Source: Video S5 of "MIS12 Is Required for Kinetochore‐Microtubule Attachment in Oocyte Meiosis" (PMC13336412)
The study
The authors delete Mis12 in mouse oocytes (Mis12 flox/flox; ZP3-Cre) and follow meiotic maturation. In some experiments they inject mRNA for another kinetochore protein, NUF2, into the deleted oocytes.

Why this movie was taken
It is listed as the control oocyte (Mis12 flox/flox, no Cre) for comparison with Mis12-deleted oocytes given Nuf2 mRNA. The identification rests on the file caption; no genotype is printed in the frames, so a file mix-up cannot be excluded. One live oocyte is shown in a single panel. EGFP-MAP4 (green) labels microtubules and H2B-mCherry (magenta) labels chromosomes. Oocytes were held in IBMX, then washed into M2 medium and imaged by confocal microscopy: 15 z-slices 3 µm apart, every 10 min. The printed clock runs from 0 to about 15 h 12 min. The scale bar is unlabelled; the matching figure gives 20 µm for its own bar.

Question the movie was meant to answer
How do the spindle and chromosomes behave over time during meiotic maturation in a control oocyte?

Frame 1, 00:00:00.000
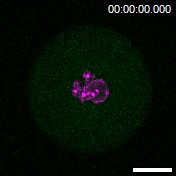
This fully grown mouse oocyte is still in prophase I arrest, or only just leaving it: its chromatin is in the germinal-vesicle arrangement and it has no spindle. H2B-mCherry outlines a ring, most likely chromatin wrapped around the nucleolus, with further strands beside it. The brightest spots are probably chromocentres, where pericentromeric heterochromatin clusters. Individual bivalents have not yet condensed. EGFP-MAP4 is faint and diffuse through the cytoplasm, so no dense microtubule array has formed. The nuclear envelope is unlabelled, so its integrity is inferred from the chromatin.

IBMX holds the arrest by blocking cAMP breakdown, which keeps PKA active and CDK1 low. In other work, washout lets CDK1 rise, the envelope breaks down and acentriolar microtubule-organising centres build a spindle around the 20 bivalents. Kinetochores capture microtubules, with the MIS12 complex helping to join the inner kinetochore to the NDC80 complex, which contains NUF2. Once attachments satisfy the checkpoint, APC/C triggers anaphase I; an off-centre spindle makes the division asymmetric, yielding a small polar body and an egg arrested in metaphase II.

As the listed control, this oocyte should provide the timing and fidelity of spindle assembly, alignment and segregation against which Mis12-deleted oocytes given Nuf2 mRNA are judged.

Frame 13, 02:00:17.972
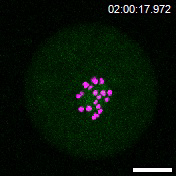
The oocyte has left prophase arrest and entered prometaphase I. Its perinucleolar chromatin ring is still present at 30 min but gone by 40 min, when the chromatin has drawn into a compact, coarse mass. That probably brackets nucleolar disassembly and envelope breakdown, as expected once CDK1 rises, though neither structure is labelled.

Condensin-driven compaction probably follows: the mass resolves into thick clumps by 1 h and largely separate bodies by 1 h 20 min, most of them presumably bivalents. They then move apart, more slowly, into a loose, roughly rounded cluster by 2 h. EGFP-MAP4 is not enriched at the chromatin at 20 min, but from about 1 h it is roughly 2.5 times the cytoplasmic level among the bodies and fills the cluster. Microtubules have therefore probably massed around the chromatin within about half an hour of envelope breakdown, although no bipolar spindle is visible.

In other mouse oocytes, a growing microtubule ball pushes bivalents outward before stable kinetochore attachment. The early mass here appears as the bivalents spread, so such pushing is plausible, though no force is measured. Fewer than 20 bodies can be separated, probably because some overlap, so this is not evidence of chromosome loss.

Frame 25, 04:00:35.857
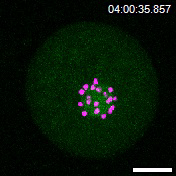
The oocyte remains in prometaphase I with an apolar microtubule mass among its bivalents, which rounds up and thickens modestly. EGFP-MAP4 in this mass stays near 2.4 times the cytoplasmic level until about 3 h and reaches about 2.7 times from 3 h 20 min to 4 h. The cytoplasm also brightens by about a fifth, probably as the reporter accumulates, so much of the visible brightening need not mean more microtubules. RanGTP and acentriolar organising centres probably sustain the mass, although neither is labelled.

The bivalents shuffle locally. Many now lie around the edge of the microtubule mass; those seen over its middle may be on its near or far surface. They form no metaphase plate, and the mass shows no clear poles. In other mouse oocytes, a ball stage like this comes before kinesin-5-driven bipolarisation, and stable end-on kinetochore attachments form late.

The cluster becomes rounder but hardly expands. Most spreading therefore accompanied the first appearance of the microtubule mass rather than its later thickening, which fits outward pushing by early microtubules but does not prove it.

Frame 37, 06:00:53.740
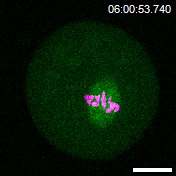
The oocyte's microtubule ball is becoming a bipolar spindle, and its bivalents are congressing to the equator. The cluster is still dispersed at 4 h 20 min but draws into a rough oblique band by 5 h, as the EGFP-MAP4 mass starts to lengthen. That mass then lengthens further on both sides, forming a clear barrel with broad ends by 5 h 40 min to 6 h, about one and a half times as long as wide. A bivalent lying apart at 5 h 40 min is no longer separate at 6 h, so most bivalents now lie within the band, though it is uneven and too new to call a settled plate.

Kinesin-5 sliding probably drives elongation. In other mouse oocytes, NDC80 also recruits PRC1 to kinetochores to aid bipolarisation (PMC7253481), and bivalents form an equatorial belt before stable biorientation. Some bodies now appear stretched along the spindle axis, suggesting that sister-kinetochore pairs are being pulled toward opposite poles, although overlapping bivalents could look similar. Homologues have not visibly separated.

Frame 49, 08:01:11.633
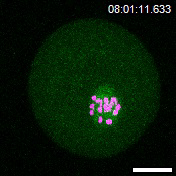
The oocyte is still in prometaphase I, with a bipolar-looking spindle but no maintained plate. By 6 h 20 min one body lies well off the plate, beside the spindle toward one pole. By 6 h 40 min to 7 h the band has opened into a scatter, including two bodies near the other pole. Change is then slow: the first outlier rejoins the cluster by 8 h, but the pair near the other pole stays out.

Kinetochores may have lost or be correcting unstable attachments, as Aurora B/C-driven correction does in other oocytes. Spindle tilting is a strong alternative in a projected stack: it would open the plate toward face-on, shorten the EGFP-MAP4 barrel while leaving its width nearly unchanged, and make stretched bivalents look rounder, all seen here. Tilt less easily explains the early lone outlier, so both may contribute.

The bodies have not sorted into two sets, so this is not anaphase; whether any homologues have separated cannot be resolved.

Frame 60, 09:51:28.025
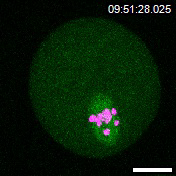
The oocyte's bivalents are gathering back into a rough plate while the bipolar spindle lengthens and shifts toward its nearer cortex. One of the two bivalents stranded near the cortical pole seems to rejoin the band by 8 h 20 min, when several bivalents look stretched along the axis. After bivalents straggle on the cortical side, the main group tightens into an uneven, oblique band by 9 h 30 min. One body stays out toward the cortical pole and another lies just off the band.

The EGFP-MAP4 barrel lengthens gradually. Spindle tilting back into view could explain part of this, but not the outlier that persists with the barrel in profile, so real misalignment now looks likelier. It probably lacks stable attachment to both poles.

In other mouse oocytes, formin-2-dependent actin moves the spindle; actin is unlabelled here. Homologues have not separated into two sets, so anaphase I has not begun about 9 h after presumed envelope breakdown. The unaligned body may be sustaining checkpoint signalling, though in mouse oocytes a few misaligned bivalents often fail to block anaphase (PMC3898714).

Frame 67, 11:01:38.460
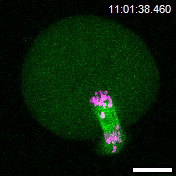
The oocyte has entered anaphase I and is extruding a polar body. For about 50 min the bipolar spindle changes little, and at 10 h 41 min several bodies, including the persistent outlier, are still off the plate. Homologues then separate abruptly, forming two groups by 10 h 51 min. APC/C has presumably activated separase, about 10 h after presumed envelope breakdown. The off-plate bodies may have delayed anaphase, but full alignment was not required.

By 11 h the two groups lie near opposite ends of a longer, narrower spindle, consistent with poleward movement plus elongation. EGFP-MAP4 brightens between them, suggesting densely bundled midzone microtubules. The cortex bulges around the outer group and indents beside the spindle, probably through actomyosin contraction, although the polar body is not yet sealed off.

One body lags in the midzone nearer the egg-side group. It could be a late-resolving attachment or a missegregating chromosome; its origin and fate are unclear, so alignment errors cannot yet be equated with aneuploidy.

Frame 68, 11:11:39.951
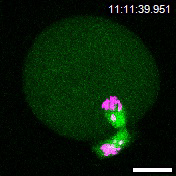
The oocyte is in late anaphase I to telophase I, and cytokinesis is dividing the spindle between egg and polar body. EGFP-MAP4, continuous between the chromosome groups 10 min ago, now forms two bright halves joined by a narrow, dimmer waist at the indented cortex. An actomyosin ring has probably squeezed the midzone microtubules together there. The dimness could mean fewer microtubules or poor MAP4 access to tightly packed overlaps, as at other midbodies. A bridge remains, so abscission cannot be claimed.

The spindle has bent as the polar body swings sideways along the egg surface, perhaps because furrowing is uneven or space outside the egg is limited. Both chromosome groups look more compact.

The lagging body remains separate, but lies on the egg side of the waist, so it will probably stay in the egg. One or two smaller bodies trail on the polar-body side. The earlier outermost body is no longer separate and has probably joined the polar-body group. Neither partition nor lagging reveals whether chromosome number is correct.

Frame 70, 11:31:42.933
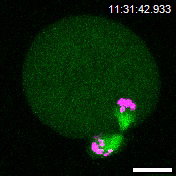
The oocyte is in telophase I, and its lagging chromosome has apparently caught up with the egg set. The gap between them narrows by 11 h 21 min and they touch by 11 h 31 min, although overlap in projection could mimic contact. A late-resolving kinetochore attachment now looks more likely than lasting loss, but being retained in the egg does not prove correct segregation.

The EGFP-MAP4 bridge has become two cones facing a dark gap at the furrow. Midzone microtubules have probably been compacted into a midbody, whose dense overlap often excludes label in other cells. Real disassembly is also possible, and abscission remains unproven.

The egg chromosomes pack into a curved cap, while the polar-body set loosens into an arc of separate pieces around its microtubules. The trailing bodies can no longer be followed individually. Both sets stay condensed, as expected when oocytes enter meiosis II without an interphase, and no second spindle has formed yet.

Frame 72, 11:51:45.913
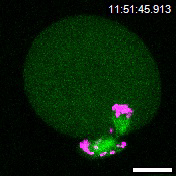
The oocyte is finishing telophase I, and its two chromosome sets now behave differently. The egg set stays packed as a cap on its microtubules; the body that had caught up is merged with it by 11 h 41 min, supporting a late-resolving lag. The polar-body set disperses: pieces reach the furrow end by 11 h 41 min, and by 11 h 51 min they line much of the periphery around a central EGFP-MAP4 mass as the polar body flattens along the egg. Its chromosomes have probably lost organised pole attachment and are being displaced outward by microtubules, although rotation of the set could contribute.

The egg's EGFP-MAP4 cone dims and becomes more column-like, perhaps as anaphase microtubules are remodelled for meiosis II; no new bipolar spindle is evident.

One small H2B body, probably the faint signal seen earlier at the polar-body border, now appears beside the egg's half-spindle. It could be a polar-body chromosome projected over the egg or one stranded in egg cytoplasm, so aneuploidy remains unresolved.

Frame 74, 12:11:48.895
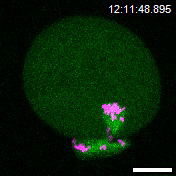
The egg is probably moving from telophase I toward prometaphase II: its chromosome cap loosens while the anaphase microtubules beneath it are remodelled. EGFP-MAP4 at the tip of the half-spindle dims, but it spreads up into the chromosome cap, where it rises from about 1.6 to 2.2 times the cytoplasmic level by 12 h 11 min. By 12 h 1 min one body stands apart on the furrow side and another protrudes toward the half-spindle, an arrangement that lasts to 12 h 11 min. Microtubules are therefore probably assembling around the chromosomes again, perhaps as CDK1 activity returns. No second spindle pole is evident, so a bipolar meiosis II spindle cannot be claimed. The earlier lagging body could be one of these, so its merger with the cap may have been temporary or only overlap.

The polar body flattens and widens against the egg as its central EGFP-MAP4 mass disperses into a fainter band, suggesting microtubule loss or spreading. Its chromosomes stay scattered.

The small border body appears by 12 h 11 min as two faint pieces running from beside the half-spindle to the polar body. They could be chromatin stretched across the division site, separate chromosomes, or polar-body chromatin projected over the egg. Chromosome partition therefore remains uncertain.

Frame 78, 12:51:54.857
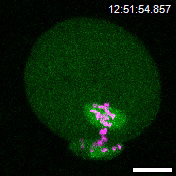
The egg has entered prometaphase II, and a new spindle forms where the anaphase half-spindle stood. The cone is still recognisable at 12 h 21 min as the cap loosens. By 12 h 31 min the chromosomes have opened apart and EGFP-MAP4 forms an oblong mass among them, turned roughly 60 degrees from the old division axis. One chromosome lies near an end at 12 h 41 min but is no longer separate at 12 h 51 min, when most chromosomes form a ragged band with microtubules on both flanks. Bipolarity is therefore likely, about 2 h after anaphase I onset. Renewed CDK1 activity and kinesin-5 sliding probably drive this; EGFP-MAP4 cannot show whether old microtubules are reused or replaced.

The border chromatin brightens into a chain reaching from just outside the spindle into the polar body. A bright body appears at its egg-side end at 12 h 41 min, as an egg chromosome that had strayed toward the furrow is no longer seen at its earlier place, so that chromosome may have joined the chain. Alternatively, polar-body chromosomes may be turning over the egg: those at the polar body's far end fade as the chain brightens, as tilting through an image stack shallower than the oocyte could cause. Chromatin trapped at the division site also remains possible.

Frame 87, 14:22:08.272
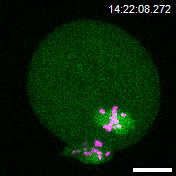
The egg has built a bipolar meiosis II spindle, but its chromosomes have not settled into a stable metaphase II plate. They tighten into a band between two EGFP-MAP4-rich halves by 13 h 22 min, after one had strayed near a pole at 13 h 2 min. Bodies then reappear off the band, and by 14 h 22 min at least one lies on each side. In other mouse eggs, chromosomes also move poleward, return and wobble before aligning, usually within about 70 min (PMC6680117), so alignment here looks slow. Unstable kinetochore attachments and their correction probably explain this, although slight spindle rotation could exaggerate the scatter.

The border chain touches the chromosome band at 13 h 2 min and has split by 13 h 22 min. A small piece at its egg-side end stays next to the band and seems to merge with it soon afterwards, while the rest remains as a bright clump beside the polar-body chromosomes. The piece may be an egg chromosome that had strayed toward the furrow and returned, a chromosome newly captured by the meiosis II spindle, or one merely overlapping it. The gap then widens as the spindle shifts away. The clump may hold several chromosomes, but without a membrane marker its owner, and the egg's chromosome count, remain unknown.

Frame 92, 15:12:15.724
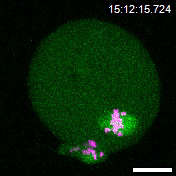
The egg is bringing its meiosis II chromosomes closer to a metaphase II plate, but alignment is still incomplete when the movie ends. The body farthest toward the inner pole reaches the band by 14 h 32 min and has merged by 14 h 42 min, so it has probably gained attachment to both poles. A body on the opposite side touches the band around 14 h 42 to 14 h 52 min, then stands apart again. At 15 h 12 min small bodies still flank the plate, consistent with continuing attachment correction. The spindle stays bipolar and turns slightly, and sister chromatids do not separate into two sets. In other mouse eggs, EMI2 restrains APC/C to hold metaphase II, but this egg is not yet stably aligned.

The bright border clump drifts with the polar-body chromosomes and away from the spindle, so polar-body ownership now looks likelier, though unproven.

As a comparison, this listed control divides and rebuilds a spindle, but with lagging and misalignment; one oocyte cannot show whether that is typical, and its ploidy remains unknown.

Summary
A mouse oocyte matures by building spindles without centrosomes, attaching chromosomes through kinetochores and dividing asymmetrically. This one starts with germinal-vesicle chromatin. The perinucleolar ring disappears between 30 and 40 min, probably bracketing envelope breakdown as CDK1 rises, and bivalents condense and spread by 2 h. EGFP-MAP4 marks a microtubule mass among them from about 1 h, which rounds up by 4 h, starts to lengthen by 5 h and is a bipolar spindle by 5 h 40 min to 6 h. The first chromosome band scatters from 6 h 20 min, partly perhaps through spindle tilt, and regathers by 9 h 30 min with outliers.

Homologues separate between 10 h 41 min and 10 h 51 min, presumably after APC/C activates separase. A polar body forms from 11 h, and a lagging body apparently catches up with the egg set by 11 h 31 min. EGFP-MAP4 spreads into the egg chromosomes by 12 h 11 min, forms an oblong spindle by 12 h 31 min and a clear bipolar meiosis II spindle by 13 h 22 min. The egg's chromosomes are mostly, but not fully, aligned at 15 h 12 min.

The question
The movie answers partly. It clearly shows the sequence: germinal-vesicle chromatin (0 h), a bipolar spindle with a rough plate (6 h), anaphase with polar-body extrusion (11 h to 11 h 11 min) and a second bipolar spindle (15 h 12 min). It also shows that chromosome behaviour is imperfect: alignment is lost and regained, one body lags at 11 h 11 min, and bodies flank the final plate. The paper's other listed control (Video S1) reaches anaphase I at a similar time, 10 h 31 min, but from a tight plate and without a visible midzone laggard, so the two controls differ in alignment. In the listed Mis12-deleted oocyte of Video S2, no plate is evident in either division. This oocyte's plates and spindles therefore resemble the control more, which makes a file mix-up less likely without excluding it. Kinetochore attachments, checkpoint activity and chromosome number are not resolved, and judging a rescue requires many identified oocytes.

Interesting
1. Anaphase I begins although several bodies were off the plate at 10 h 41 min. The checkpoint may have tolerated a few poorly attached bivalents, as often reported (PMC3898714), or these were already attached; in half-sized oocytes a single bivalent can keep the checkpoint active (PMC3220673). Confidence is high for misalignment, low for cause. Imaging MAD2 with labelled kinetochores, or fixing for cold-stable microtubules just before anaphase, would distinguish these.

2. Chromatin lies between egg and polar body from about 11 h 51 min; by 13 h 22 min the chain has split, and one piece then seems to merge with the meiosis II chromosomes while the rest stays beside the polar-body set. This could be chromatin trapped during cytokinesis, egg chromosomes straying and returning, or polar-body chromosomes overlying the egg. Confidence in a true bridge or recapture is low. A membrane marker, finer and deeper z-sections and chromosome counts in the same egg would test it.

3. Polar-body chromosomes disperse by 11 h 51 min, while the egg set stays packed and later gains a spindle. Polar-body chromosomes also scatter in the Video S1 control, so this is not peculiar to this oocyte. The polar body may lack organised poles or enough spindle-assembly factors. Confidence is fairly high for dispersal, low for mechanism. Labelling pericentrin and kinetochores in both products would help.

